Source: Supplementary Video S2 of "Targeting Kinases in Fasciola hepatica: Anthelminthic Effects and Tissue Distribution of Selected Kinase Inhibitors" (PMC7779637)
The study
The authors culture immature and adult liver flukes (Fasciola hepatica, grown in rats) with small-molecule kinase inhibitors developed for human cancer, and score the worms' motility and survival every 24 h for 72 h.

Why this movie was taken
It is an example of the motility scoring. It films one adult fluke (12 weeks after infection) after 72 h in culture medium at 37°C with 150 µM imatinib, an inhibitor of ABL tyrosine kinases; medium and drug were renewed daily. Flukes were cultured singly in 12-well plates and assessed under a stereo microscope at 10× magnification. The view is a single panel of an unstained worm in a round dish or well, with no fluorescent marker; the brown colour is not a reporter. No clock or scale bar is visible in the frames supplied, and the frame interval and playback speed are not stated.

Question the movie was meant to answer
What movement, if any, does an adult fluke make after this treatment, and in which parts of the body?

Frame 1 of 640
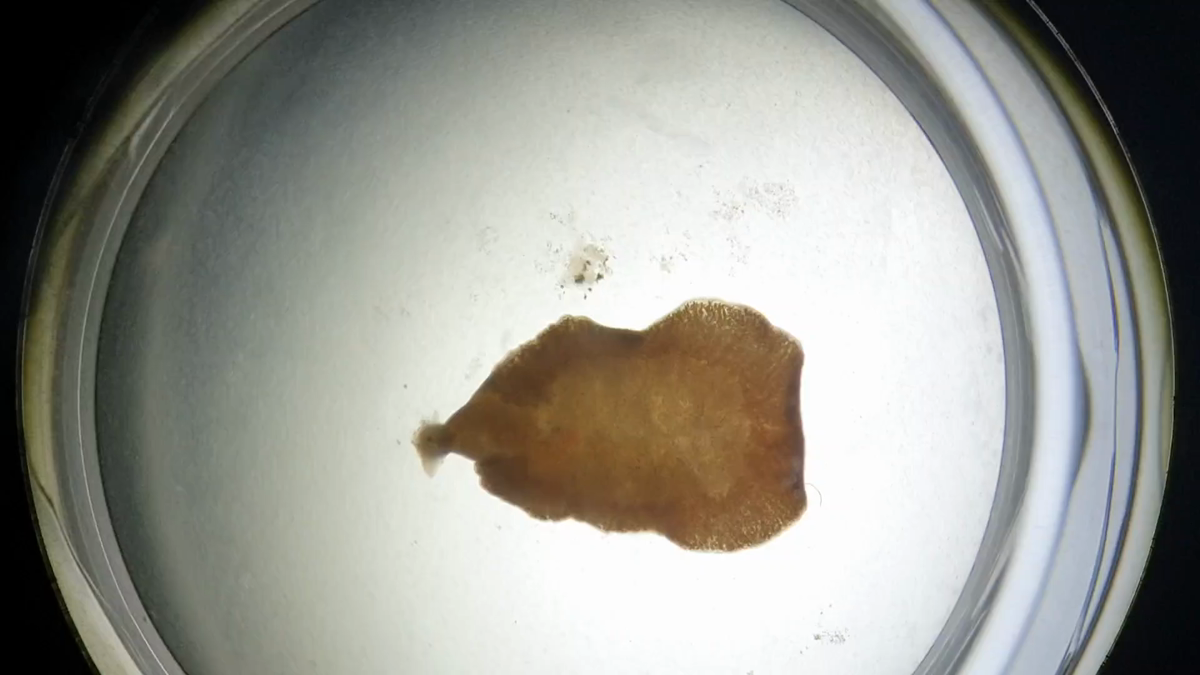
An adult liver fluke is a flat, muscular sac with no skeleton. Beneath its syncytial tegument, circular, longitudinal and diagonal muscle layers work against the fluid-rich parenchyma, so the body lengthens, shortens and ripples under control of paired cerebral ganglia and nerve cords. An oral sucker at the tip of the head cone and a ventral sucker just behind it provide feeding and grip, while branched gut caeca, vitelline follicles and reproductive organs fill the leaf-like trunk.

The experiment asks how much of this neuromuscular activity survives 72 h in imatinib. The drug inhibits ABL kinases; in schistosomes it also damages gut and gonads, so lost movement could reflect general tissue failure as much as any direct effect on nerve or muscle.

This fluke is still in one piece, but it looks short and broad, with scalloped margins and a dark, straight edge at the wide end that is probably folded or contracted. The narrow end, probably the head cone, finishes in a pale, ragged tip, which could be a flared sucker or damaged or extruded tissue. Speckling along the broad lateral margins fits vitelline follicles or fine caecal branches. Posture alone cannot separate living muscle tone from fixed contracture; only movement in later frames can.

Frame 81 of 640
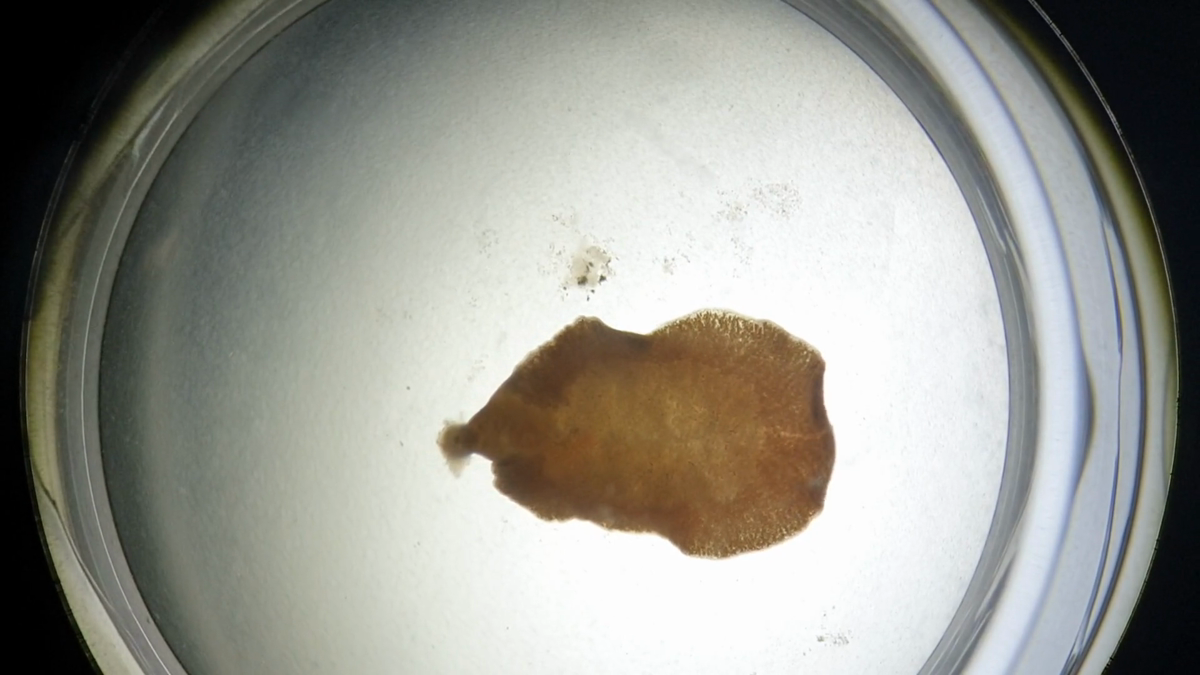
The fluke is alive and its body-wall muscle still works. After staying almost still for roughly the first two-thirds of the interval, it opens the folded hind margin: the straight, dark edge gives way to a rounded bulge, beginning on one side of the midline, while a short stretch on the other side stays dark and folded. This supports the earlier reading of a fold and argues against fixed contracture of the whole body.

At the same time the head cone and its shoulders draw back toward the trunk, moving clearly against debris that hardly shifts, so this is not just dish drift. Longitudinal muscle probably shortens the front while circular muscle, or relaxation of the fold, lets parenchymal fluid push the rear outward. Elastic recoil could add to the unfolding.

The lateral scallops largely keep their shape, and the pale tip is simply carried along, with no clear sucker action. One slow movement cannot show how much motility imatinib has cost.

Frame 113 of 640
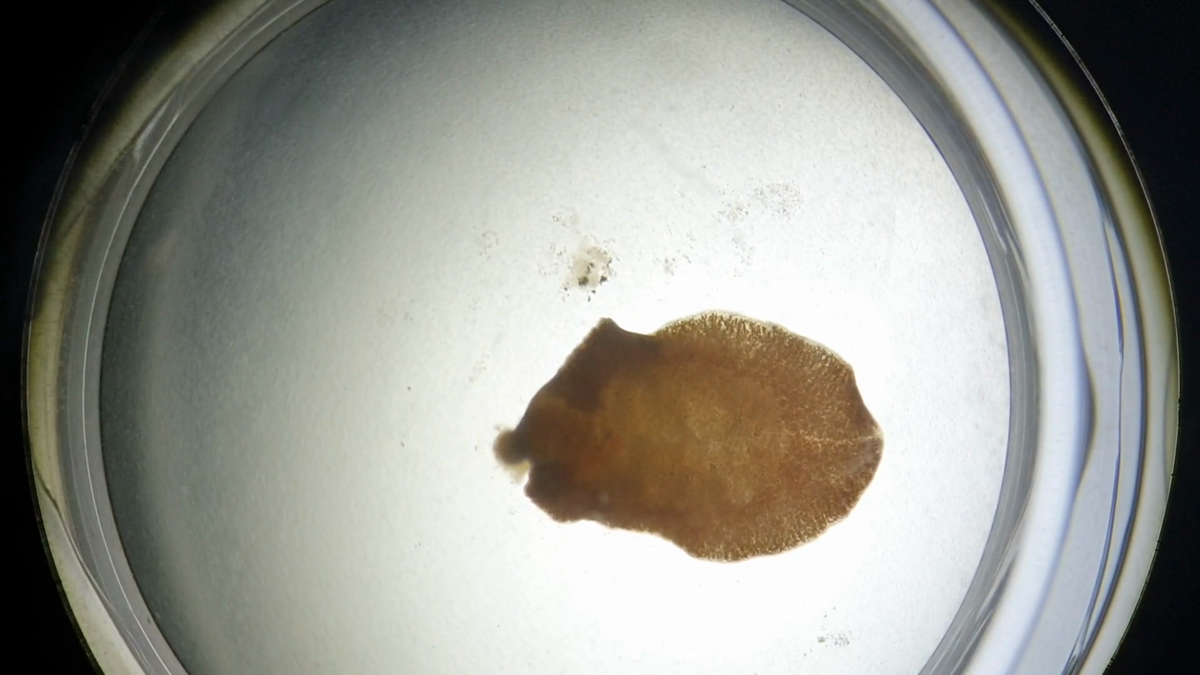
The fluke shortens its front and extends its rear in one slow, coordinated movement, so body-wall muscle is working at both ends. The head cone draws in throughout, fastest near the end, and turns from a pointed cone into a blunt stub while the shoulder tissue darkens, as expected if contracting longitudinal muscle thickens it. The hind end lengthens by a similar amount, loses nearly all of its remaining fold and becomes a blunt point.

Total length hardly changes and the broad flanks stay almost in place, while pale trunk tissue shifts rearward. The fluke is therefore probably pushing parenchymal fluid and soft tissue backward rather than crawling, with circular muscle perhaps narrowing the rear.

A pale midline streak running to the hind tip is now clearer; it fits the main excretory duct leading to the posterior pore and supports the head-tail reading. The ragged tip still follows the head passively, with no visible sucker attachment.

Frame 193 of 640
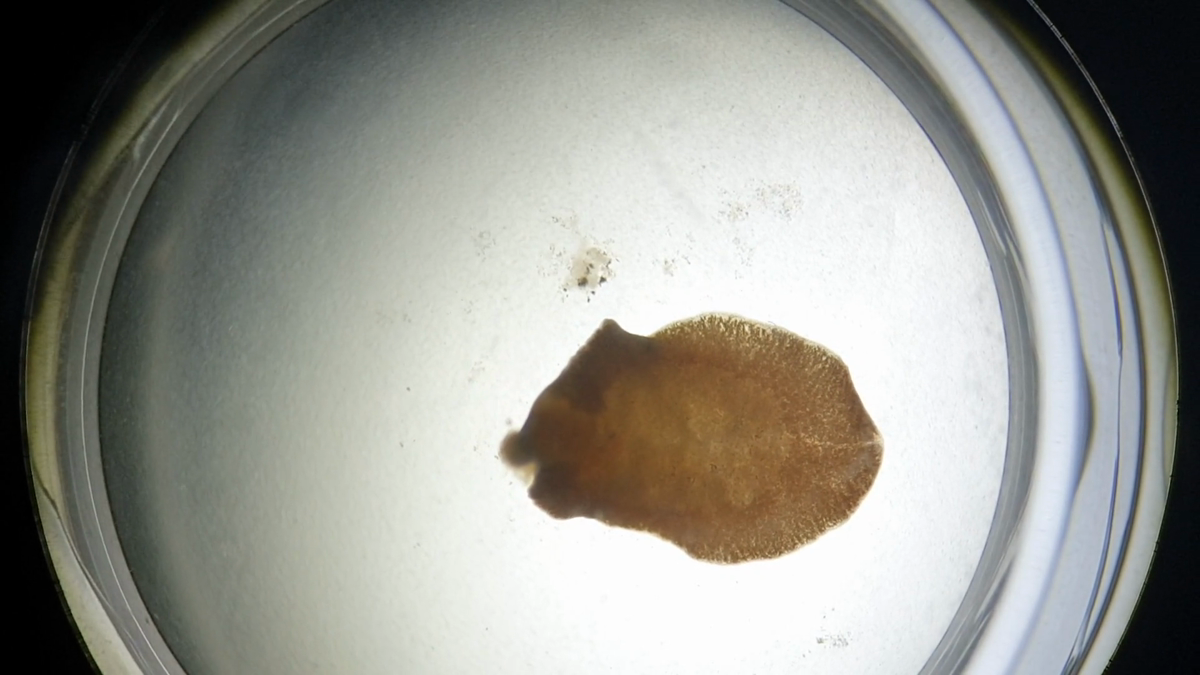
The fluke finishes its retraction and then almost stops, holding the posture it has just reached. The head end draws back only a little further, within roughly the first tenth of the interval, and then stays put. The shoulder lobe beside it draws in and rounds off slightly, which leaves a dark, rounded knob more distinct beside the pale ragged material. The hind end neither refolds nor lengthens, the excretory streak still reaches its tip, and the flanks keep their outline, so the fluid displaced earlier has not returned forward.

The early movement is probably the tail of the same longitudinal contraction. Afterwards the front muscle may hold low tone; a passive rest with nothing pulling the body back would look the same. No contraction wave crosses the trunk. Activity therefore appears intermittent. The DMSO control fluke in the companion film never holds its outline this still, so the long lull may reflect the treatment, but one worm on each side cannot prove it. The knob could be a contracted oral sucker or swollen tissue, and it shows no clear gripping or opening.

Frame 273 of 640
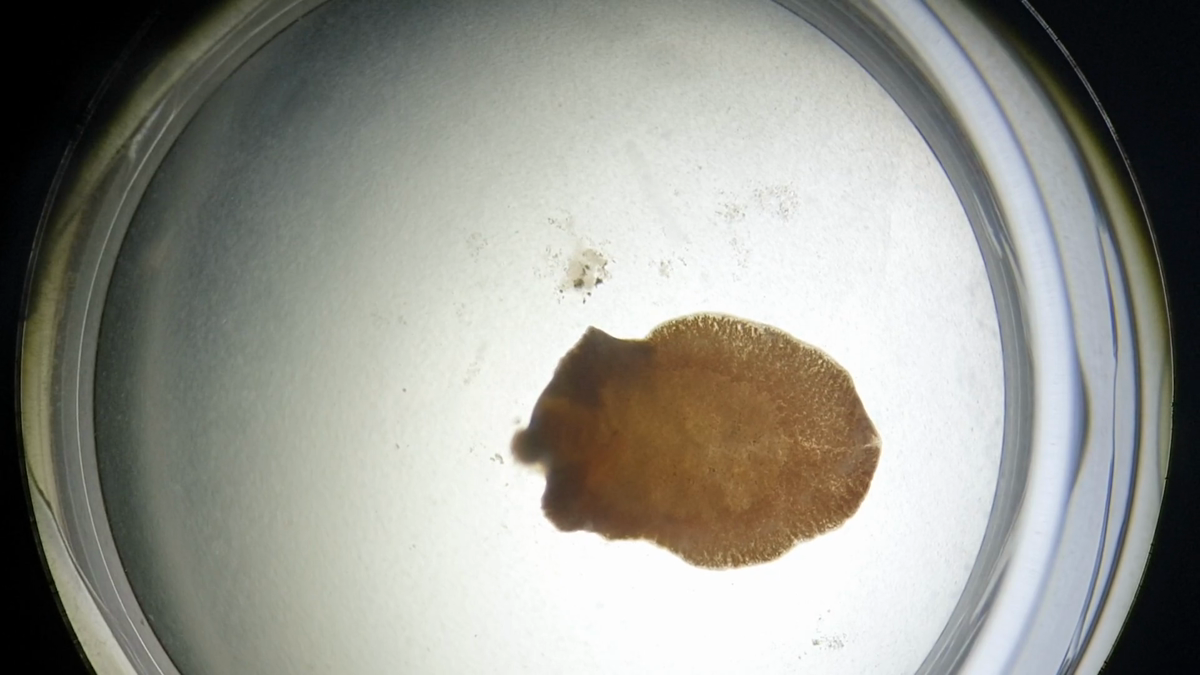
The lull ends and the fluke contracts its front again, this time without extending its rear. After little movement early in the interval, the shoulder corner on one flank creeps forward. The head tip and the opposite shoulder then pull back, fastest in the second half, and slow again by the end. The blunt cone becomes a broad, almost flat front with the rounded knob projecting from it.

Longitudinal muscle probably shortens the midline and one shoulder. Because the hind tip holds its place, the displaced tissue seems to go sideways, spreading the retracting shoulder outward, instead of backward as before. The forward creep of the other shoulder could be active, or tissue pushed aside by the same contraction.

This asymmetry fits local muscle activity better than uniform shrinkage, and weakens the idea that the fluke was simply resting. The knob keeps its shape and rides with the head, as a contracted oral sucker might, but shows no opening or gripping. The movement still fails to spread into the trunk or carry the worm anywhere.

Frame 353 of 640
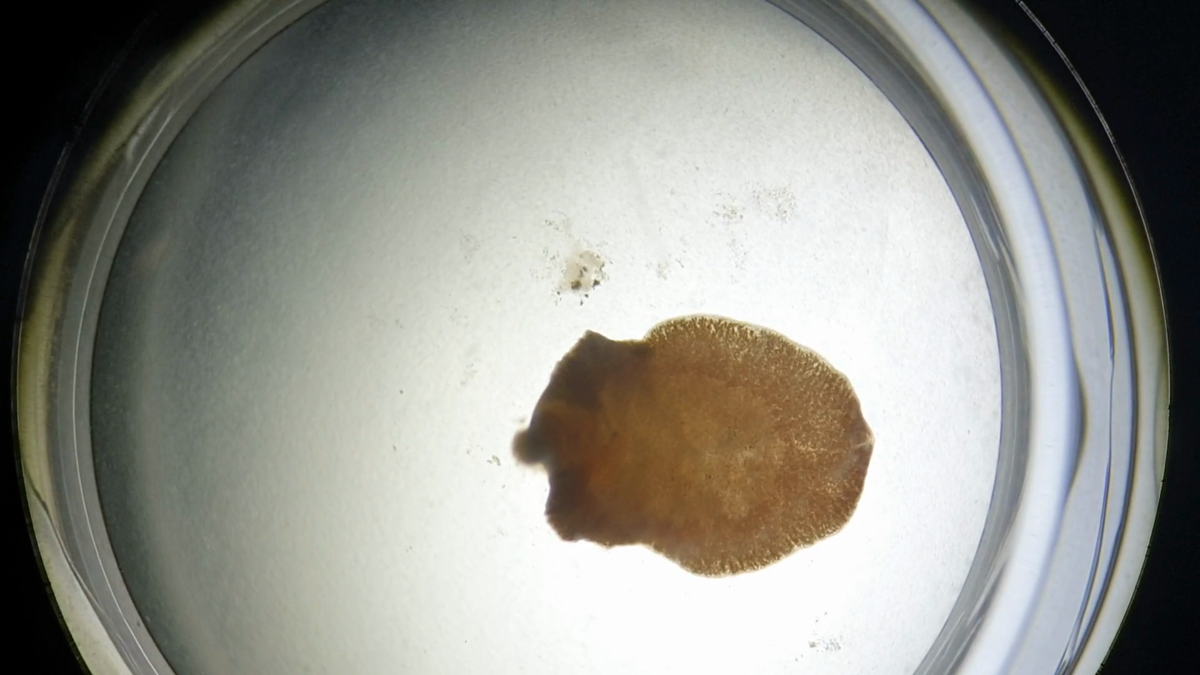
The fluke keeps shortening, much more slowly than before, and now both ends take part. After allowing for slight drift of the view, the head knob creeps back while the hind tip draws forward and blunts, beginning to undo its earlier extension. The flank beside the previously retracting shoulder bulges outward a little, and that shoulder's lobe spreads with it. The opposite flank barely moves, although its shoulder corner draws slightly inward.

Length falling as width rises is what weak longitudinal contraction would do to a body of nearly constant volume. The rear could instead be recoiling elastically as whatever extended it relaxes. The change is gradual, with no sudden twitch or travelling wave, so it probably reflects sustained low tone rather than a new contraction cycle.

The trunk edge is therefore not wholly inactive, but its part is small and may be passive displacement. The knob still shows no opening or gripping, and the worm gains no ground.

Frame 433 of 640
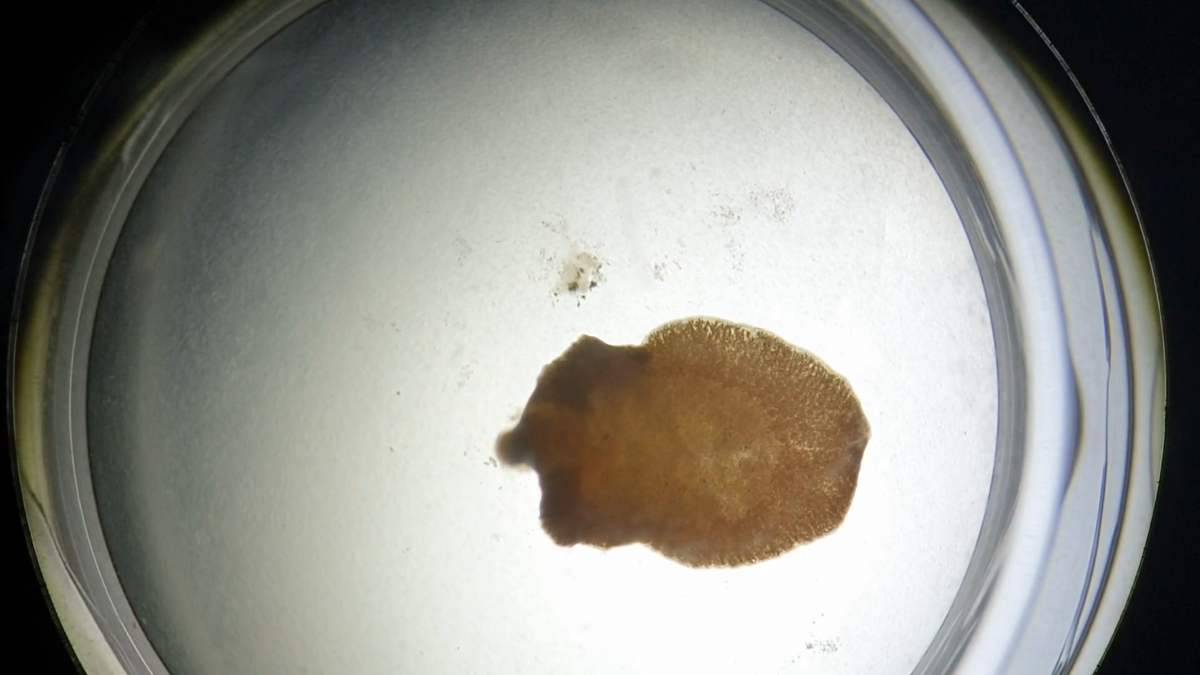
The fluke reverses its shortening and pushes its head knob forward again, while one flank draws in. The knob advances steadily through the interval, by more than the slight drift of worm and debris, and a short neck now shows behind it. The nearby shoulders advance much less, so the knob is no longer just being carried by the whole front. The flank that bulged earlier moves inward over the same period, and the rear margin on that side flattens and darkens beside the hind tip, as if starting to fold. The opposite flank and the hind tip stay almost in place.

Circular or diagonal muscle probably narrows that side and drives parenchymal fluid into the relaxing head. Passive re-extension as longitudinal muscle lets go could look similar, but the one-sided narrowing favours some active contraction.

This reversal revises my reading of simple sustained tone: the fluke still alternates weakly between shortening and lengthening. The movement remains slow and local, with no travelling wave, clear sucker grip or locomotion.

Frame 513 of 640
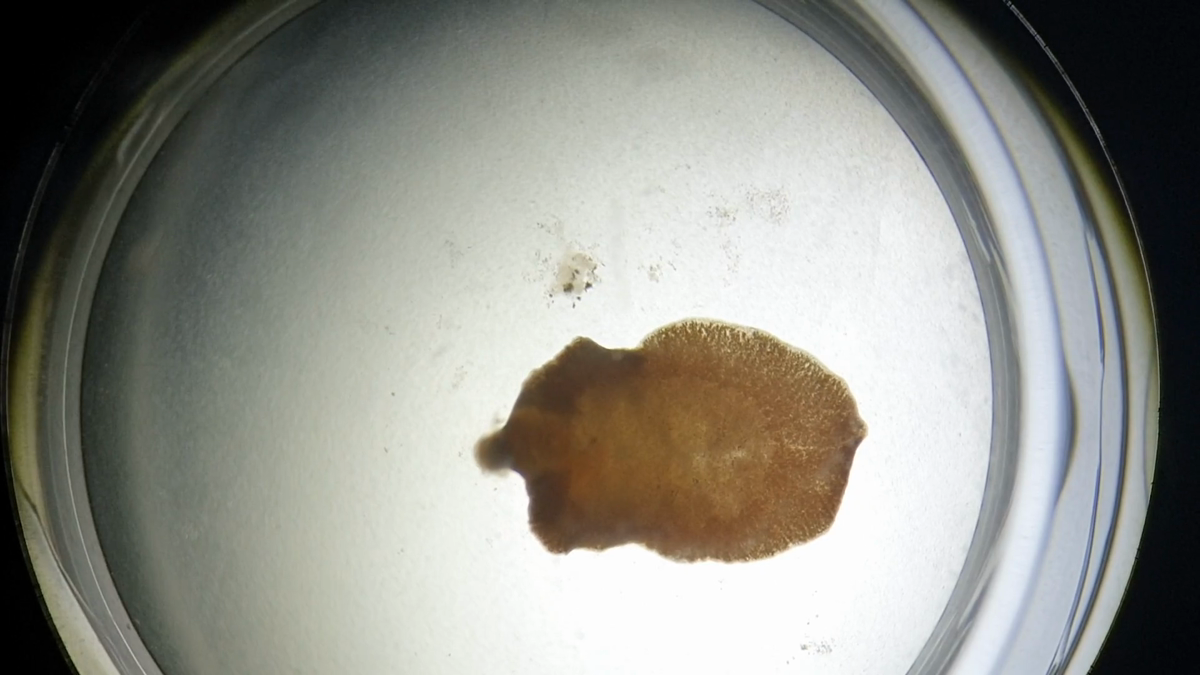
The fluke continues the same slow lengthening. After allowing for drift, the head knob advances steadily on a longer, more distinct neck. Beside the neck both shoulders follow by roughly half as much. The shoulder on the narrowing side also spreads slightly outward, while the outer corner of the opposite shoulder keeps its place. The flank behind the spreading shoulder draws in further; the other flank hardly moves.

Growing longer while narrowing at the trunk again fits parenchymal fluid being squeezed forward, probably by circular or diagonal muscle, as longitudinal muscle in the neck relaxes. The steady pace also allows passive re-extension, but the persistent one-sided narrowing still favours weak active contraction.

The hind tip stays nearly in place and stands out as a small point because the margin beside it pulls in. That margin straightens and its thin dark edge grows longer, which fits the start of a fold there. The knob reaches out but shows no gripping, and the trunk is not drawn after it, so extension still does not become locomotion.

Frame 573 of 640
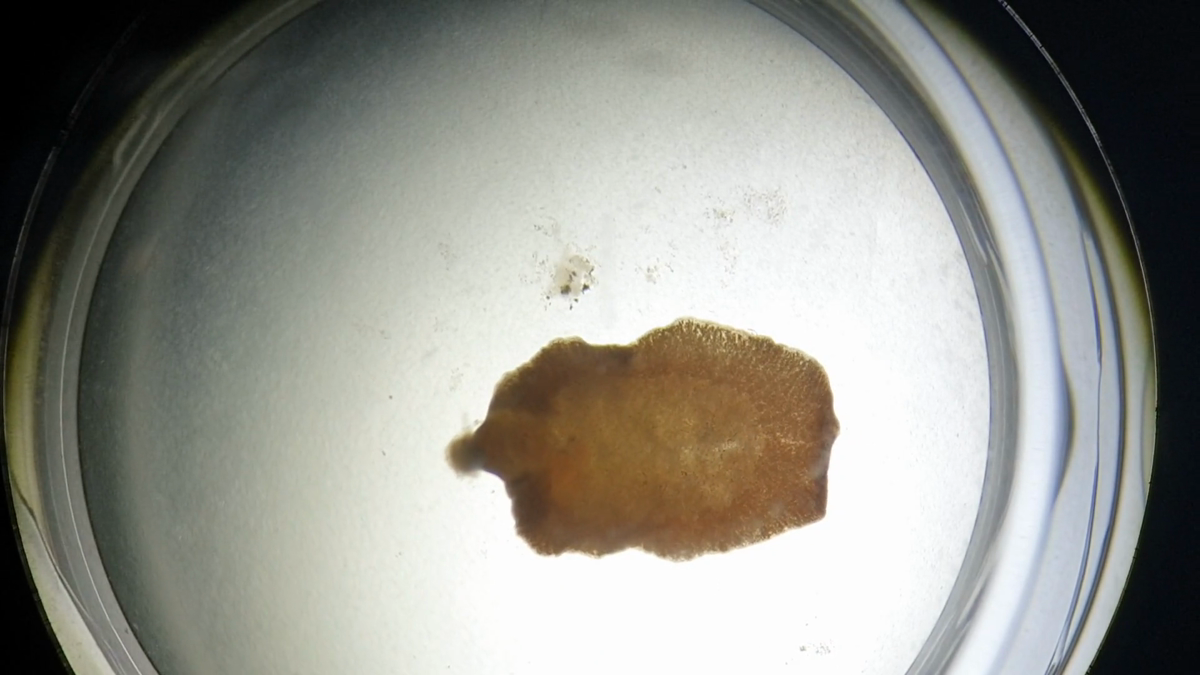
The fluke now combines the two movements it had made separately: the head extends while the hind end is drawn forward. The knob advances slowly at first, then about three times faster. The shoulder opposite the narrowing flank keeps pace with it, and the other follows about half as far. The hind tip, almost still at first, moves forward at an increasing rate and ends up displaced by nearly as much as the head, about 7% of body length. Pale axial tissue slides forward too, farther near the head than near the rear and by about 3% of body length in mid-trunk, while the flank margin opposite the fold stays nearly in place. Length and maximum width hardly change overall.

This is the early front-to-rear displacement in reverse. Longitudinal muscle probably shortens the rear and pushes parenchymal fluid and soft tissue forward, while the front relaxes or narrows. The late acceleration favours active contraction over elastic recoil.

The rear margin squares off, and beside the tip it becomes straight and dark, as expected of a fold; the flank edge also wrinkles. Because a flank margin keeps its place and no sucker grip is visible, this redistributes tissue within the outline more than it crawls.

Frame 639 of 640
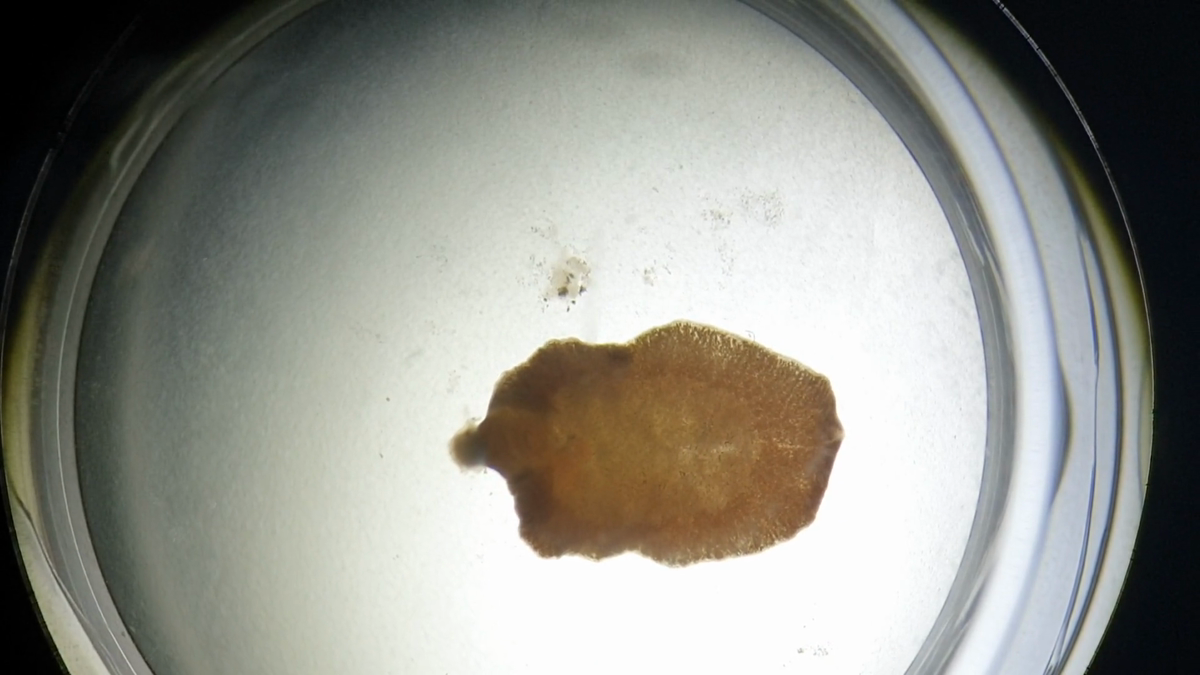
The fluke finishes the forward shift, then reverses it, so both ends swing through another slow cycle. The head knob advances and the hind tip draws in a little further during the first third. Both ends then turn back together: the rear pushes out and the knob retracts by a slightly smaller amount, quickest in the middle of the interval and slowing to a near hold. The straight, dark hind margin opens into an oblique, rounded taper, with only a narrow dark edge left beside the tip.

Pale axial tissue slides forward and back by a smaller amount, while the flank away from the folded margin stays put. This repeats the early rearward displacement: longitudinal muscle probably shortens the front and drives parenchymal fluid into a relaxing rear, although elastic recoil could help it unfold. A repeated, paired reversal makes simple passive sagging less likely.

After 72 h in imatinib, this fluke still moves its head, shoulders and hind end, but makes no visible sucker grip, strong trunk wave or forward progress; its outline ends slightly rearward of where it began. The DMSO control in the companion film stretches its head cone, narrows, folds and swings its whole trunk, changing its outline roughly ten times as much per frame. This worm is clearly less active, although two single worms and an unstated playback speed leave the size of the drug effect open.

